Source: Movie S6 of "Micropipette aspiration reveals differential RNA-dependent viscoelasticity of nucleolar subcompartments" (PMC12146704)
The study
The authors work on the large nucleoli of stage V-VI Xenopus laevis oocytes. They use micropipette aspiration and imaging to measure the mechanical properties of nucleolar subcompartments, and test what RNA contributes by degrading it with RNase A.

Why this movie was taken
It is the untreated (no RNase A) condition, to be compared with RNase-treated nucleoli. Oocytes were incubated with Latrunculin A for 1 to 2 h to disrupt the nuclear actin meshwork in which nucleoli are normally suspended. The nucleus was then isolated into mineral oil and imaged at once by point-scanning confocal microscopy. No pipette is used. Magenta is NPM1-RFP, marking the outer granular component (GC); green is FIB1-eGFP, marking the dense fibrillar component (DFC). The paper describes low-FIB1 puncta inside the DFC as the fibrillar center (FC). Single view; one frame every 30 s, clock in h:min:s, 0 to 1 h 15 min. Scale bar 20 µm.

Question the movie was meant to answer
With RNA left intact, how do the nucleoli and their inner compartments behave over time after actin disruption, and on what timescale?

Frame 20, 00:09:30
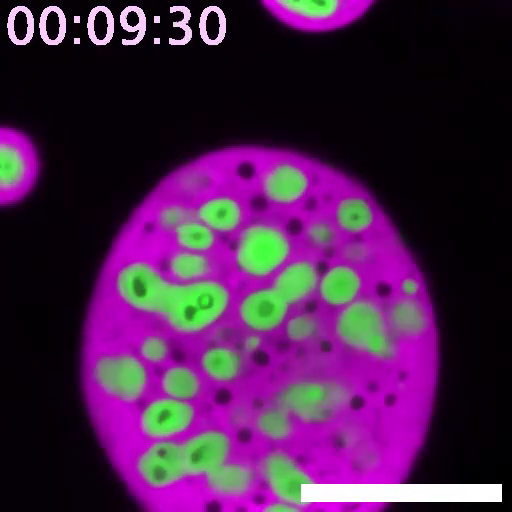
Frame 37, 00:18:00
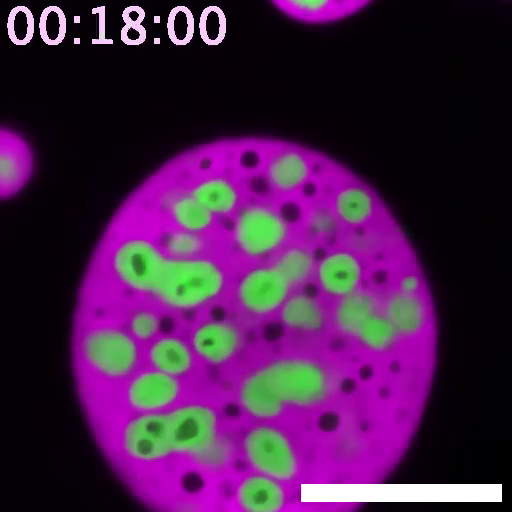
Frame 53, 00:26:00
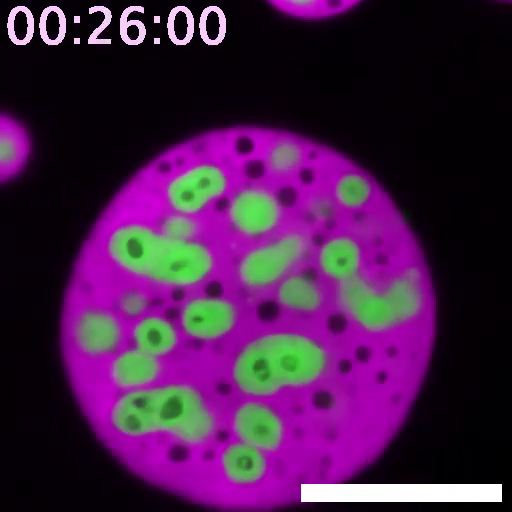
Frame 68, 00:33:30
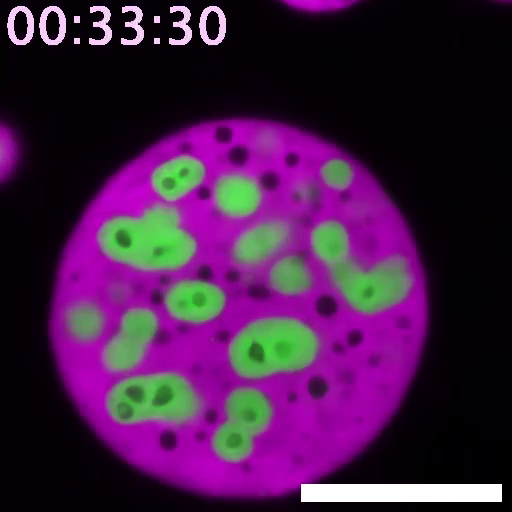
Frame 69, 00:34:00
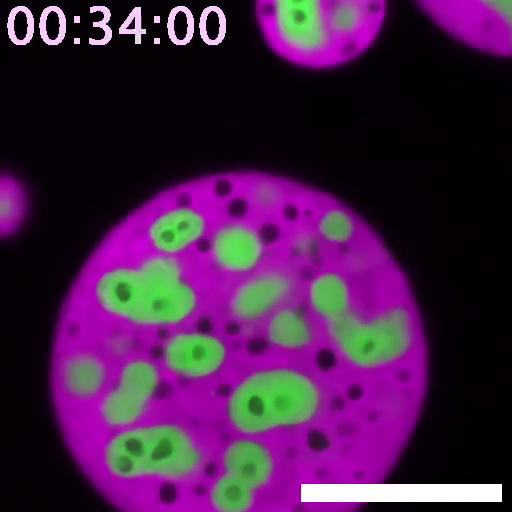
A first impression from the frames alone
Some FCs are rings: a low-FIB1 annulus around a FIB1-positive core. Seen: in several separate DFCs, an FC appears for minutes as a dark annulus with a core about as bright as the surrounding DFC, while other FCs in the same DFC and plane stay filled and dark. The notes attribute the rings to changing focus. However, sectioning a solid low-FIB1 sphere at any depth should give a filled disc, dark or faint, not a bright-cored ring. Focus can explain why rings come and go, but a core probably has to exist. Inference: FCs may have a core-shell structure, may trap DFC material when FCs meet or DFCs fuse, or may carry processing activity on an inner surface. Image sharpening or compression could exaggerate the contrast.

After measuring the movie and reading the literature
Some nucleolar fibrillar centers look hollow
In merging frog-egg nucleoli, a few of the dark inner cores look like rings or crescents around a brighter spot instead of solid dark discs, so some may be hollow or cup-shaped, but no three-dimensional images exist to prove it.

The decisive test, a z-stack through a ringed fibrillar center (FC), is not available. What is seen is two-dimensional.

FCs normally appear as dark discs in the fibrillarin-rich DFC. Here some become dark rings round a brighter spot, or crescents. A strict detector found 18 ring frames in 1740 FC detections, at 7 FC sites in 5 DFCs; only 4 sites had more than one such frame. Among sizeable, contrasted FCs this is 18 of 731 detections, so rings are a minority. A fainter ring in the upper capsule and the lower-left crescent are by eye only. Cores typically recover 35-65% of the missing signal and match the DFC only in the best frames.

Could this be optics? Simulated solid spheres gave at most a 1% central dip, and none of 1604 area-matched GC vacuoles showed a ring, though in the red channel. But rings favour fainter FCs, and core brightness follows sharpness and the neighbouring FC's darkness (r=0.65-0.88, n=11), so focus clearly gates what is seen and an artefact is not excluded. The filled neighbours are imperfect controls: kidney left scored one ring frame and has a crescent, and dumbbell left has a brief bright band.

The best independent support is Fig. 1B, another untreated Latrunculin series, with about a dozen rings and crescents. Against generality, FCs look filled in the untreated example of Fig. 4B and the fixed nucleoli of Fig. S1. The paper's text calls FCs low-FIB1 puncta and does not mention rings.

Cause is untested. In the RNase movie S7 one FC cluster rounds up and keeps two weak inclusions, about 40% refilled, so trapping is plausible; no untreated ring was seen to arise by merger. Cores are not GC: red is 57.5, against 143-168 in GC. But it also stays at FC level, not the DFC level of 81, so calling the core ordinary DFC is not established; video chroma limits this.

Shell-like FCs are known. Expansion microscopy of human cells shows UBF shells about 0.2 µm wide inside fibrillarin rings (PMC13743745, opened). What remains new is micron-scale, live frog FCs with fibrillarin-positive cores or crescents inside. I rate a real core or infold at 0.8 and hollow or cup-shaped FCs as a distinct form at 0.42. FIB1 with UBF or Pol I in a z-stack would decide.

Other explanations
(1) Focus/optics on solid FCs. FOR: flicker with focus, rings in faint FCs. AGAINST: simulation (scalar, no refractive lensing) and 0/1604 vacuoles (other channel). 0.1.
(2) Sharpening or compression. FOR: covariation with sharpness, stretched video. AGAINST: no periodic quality cycle; seen in Fig. 1B, though undeclared filtering could affect both. 0.1.
(3) Trapping as FCs meet, about 0.32. FOR: in S7 a dark cluster rounds up between frames 59 and 75 and keeps two inclusions; S1B and 4B nucleoli show filled FCs. AGAINST: S7 inclusions are only about 40% refilled (115-132 between minimum 76-82 and about 190), may be unresolved gaps, and the sample is RNase-treated; no merger was seen to create an S6 ring; Fig. 1B has rings at 0 min, in nucleoli that may have fused earlier.
(4) Core is GC: rejected in S6, red 57.5 against GC 143-168; S7 inclusions red 25-41 with no rise seen.
(5) Processing on an inner surface: untested. Fig. S1 shows 5-EU RNA low in filled FCs and says nothing about ringed ones.

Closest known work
PMC13743745 (opened): expansion microscopy and STED in human U2OS cells. UBF1 forms 3D shell-like rings (0.204 µm) inside FIB rings (0.336 µm), and FIB rings were reported earlier by others it cites. Same: the FC is a shell, not a solid ball. Differs: the shell is defined by UBF, the passages read do not report FIB1 inside it, size is 5-10 times smaller, cells are fixed. Left as new: live, micron-scale frog FCs, with FIB1-positive cores and crescents inside the low-FIB1 body.
PMC12146704 (source, opened): displays rings, does not discuss them.
Not opened, search abstracts only: PMC10630424 (theory of nascent RNA as FC surfactant), PMC13001306 (simulated vesicle-like condensates), PMC11996177 (Treacle and FC assembly). Older EM of amplified nucleoli was not found in this collection.

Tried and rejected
Checks failed (import); a check printed nothing; the dumbbell track in a check stuck and is void. The mostly smaller vacuole control of a check (0/963) is replaced by the area-matched one (0/1604). My earlier count of six DFCs is narrowed to five by detector, and my claim that filled neighbours 'never rang' is withdrawn. A mobile droplet as the cause of flicker is less likely than focus, on n=11. DFC fusion during the movie as the general trigger is unsupported. The strict detector misses faint, off-centre and crescent cases, so 2.5% is not a prevalence.

